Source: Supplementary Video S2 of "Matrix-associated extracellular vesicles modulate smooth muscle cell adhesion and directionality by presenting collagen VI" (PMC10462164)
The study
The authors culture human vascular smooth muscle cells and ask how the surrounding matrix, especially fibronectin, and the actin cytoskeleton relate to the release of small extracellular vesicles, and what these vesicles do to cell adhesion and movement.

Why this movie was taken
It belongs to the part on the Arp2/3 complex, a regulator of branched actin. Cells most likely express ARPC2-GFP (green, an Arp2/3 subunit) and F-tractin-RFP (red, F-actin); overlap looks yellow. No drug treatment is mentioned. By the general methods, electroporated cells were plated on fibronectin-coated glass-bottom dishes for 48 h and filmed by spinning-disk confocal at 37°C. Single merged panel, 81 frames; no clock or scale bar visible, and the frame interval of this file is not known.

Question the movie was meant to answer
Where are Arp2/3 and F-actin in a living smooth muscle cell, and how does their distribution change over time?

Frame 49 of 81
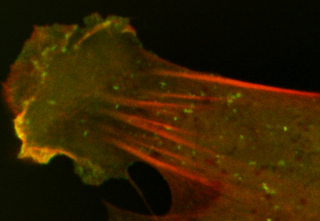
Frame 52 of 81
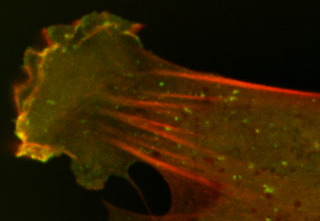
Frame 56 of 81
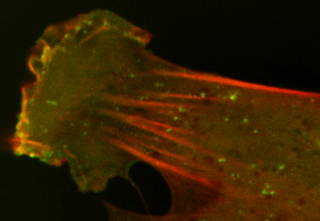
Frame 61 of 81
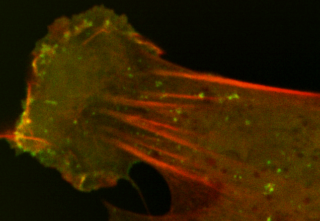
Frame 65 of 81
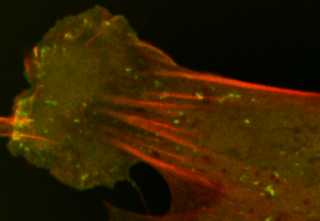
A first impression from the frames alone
A protrusion tip travels rearward along the flank thought to be tense and non-protrusive. Seen: an F-actin-rich point appears on the shoulder near frame 49 and its tip moves progressively toward the cell body along the flank through about frame 70, covering roughly one-sixth of the field width. The sheet behind it becomes a thin F-actin line with ARPC2 outside. A small bump remains at the junction with the flank bundle in 74-81. Inference: this could be a lateral protrusion wave or a membrane web zippering along the flank bundle, spreading tangentially where ordinary front extension is not expected. It qualifies the early reading that the concave flank does not protrude, although the bundle itself stays in place.

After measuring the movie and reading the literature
A sheet sweeps backward along the cell's flank
Once, in the one cell filmed, a thin actin-rich flap from the cell's front swept backward along a previously still, inward-curved side edge at a steady pace, slowed near the start of a thick actin cable, then sank back and left the edge little changed.

This is one event in one cell. The tests that would settle its mechanism (z-stack, adhesion markers, Arp2/3 inhibition, repeats) cannot be run on this material.

The cell carries a ruffling fan at its front; behind the fan's upper shoulder its side curves inward to a thick actin cable. For the first 43 frames that concave side is still, its edge moving by no more than one pixel. Then a pointed, actin-rich flap, visible on the upper front at frames 42-44, passes the shoulder and runs backward along the side. The edge kymograph shows one unbroken diagonal, at a steady 2.3 pixels per frame for three thresholds. The first reader's observation therefore holds, with an onset about five frames earlier. The frame interval is unknown; with the scale bar of the matching still in Fig. S2A, the tip covers about 0.30 micrometres per frame.

The flap lengthens while its rear stays near the shoulder, although part of that fixed rear comes from the measuring mask. Its area outside the old edge grows from about 20 to 279 pixels between frames 50 and 59. The old cortical actin line stays; a second, brighter line appears outside it, then falls inward and joins it at about frame 68. Lateral extension and web-like closure, the first reader's two alternatives, are probably two phases of one event. The fast run ends near frame 66 and a remnant creeps to where the edge meets the cable, which never moves outward. "The flank does not protrude" thus fails for the thin part and stands for the cable part. Tension was not measured.

Colour does not settle the mechanism. The sheet holds ARPC2 at a ratio between the cable and the front lamellipodium. The leading tip looks ARPC2-poor in 14 of 16 frames, but a delay of one frame between channels would remove most of the difference. ARPC2 lying outside the actin line is seen at frame 68 but not at 74 or 81. Actin on the swept side ends about 1.3 times its earlier level and still falling, so no lasting bundle is shown.

The paper mentions only a lamellipodial scaffold and moving spots, and its supplement text adds nothing on this event. The three other movies carry other markers and are not a fair test. A filled notch on the lower front is not a clean second case. Sideways-moving filopodia that become arcs, ruffles travelling along elongated cells and front-to-back waves in amoebae are in print. I judge this a clear single example of a known behaviour, on a flank that had been still.

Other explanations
1. Rearward-sweeping filopodium or microspike with a trailing web (about 40% as a component, compatible with the above). For: thin red spike at the tip in frames 43-56 with sheet behind; bright line left afterwards. Against: the tip becomes a broad wedge, the sheet contains ARPC2, and the spike's low ARPC2 is not safe.
2. Zippering of an overhanging web onto the flank (about 30% as a component). For: the overhang closes, the outer line falls in and joins. Against as the whole story: area first rises more than tenfold. Adhesion untested.
3. An existing fold sliding bodily or passing through focus (about 12%). Against: structure lengthens, edge displaced up to 24 px, front in both channels within 0-1 frame. For: single plane, hazy tip, failed node tracking.
4. Separate protrusions in succession (about 3%). Against: one unbroken track.
5. Drift, splice or colour lag as the cause of the movement (under 2%). Against: drift 0.6 px at most, front in both channels. Lag remains a serious explanation for the tip's red colour only.

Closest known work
Nearest: PMC2910478 (opened). Lateral filopodia in migrating cells including B16F1 move along the lamellipodium or toward the cell body, merge and become actin arcs. Same: an actin spike moving sideways and rearward, then an actin line. Differs: no sheet travelling along a concave flank, no ARPC2.
PMC7374753 (opened): actin ruffles travel along elongated cells on suspended fibres at 6.58 um/min, fold into spikes, and sheets later fill gaps. Same: ruffle travelling along the side. Differs: 3D fibres, spiral path.
PMC3305346 (opened): Dictyostelium curvature waves run front to back along the sides when unattached. Same: front-to-rear bump. Differs: amoeba, repeated waves, no bundle. It cites Doebereiner et al. 2006 on lateral membrane waves as a general pattern of motile cells (not opened).
PMC8185649 (opened): WAVE complex at saddle curvature, proposed to spread lamellipodia laterally; a possible mechanism, untested here.
Seen only as search entries: PMC3080874, PMC4766498, PMC6705860.
Left as new: one measured example on a quiet concave flank of a human vascular smooth muscle cell, slowing near the start of a thick bundle.

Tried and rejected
ARPC2-poor leading tip: withdrawn as a firm claim after the channel-delay test; frames 50-51 of that test tracked the wrong point (ratio 0.95-1.14). Lower-front notch as a second sweep: no clean front, and my automatic front finder failed there. Early 2D tip tracking caught small bumps, so its ratios for frames 46-56 are not used. Tracking one green node to fix the root jumped between x 126, 130 and 139. The late slope at threshold 4 was spoiled by the loss of the bump. Media-2 and media-4 left-edge measurements failed. A lasting change of flank shape or bundle: not upheld. Ten literature searches found no match for this exact event in vascular smooth muscle.

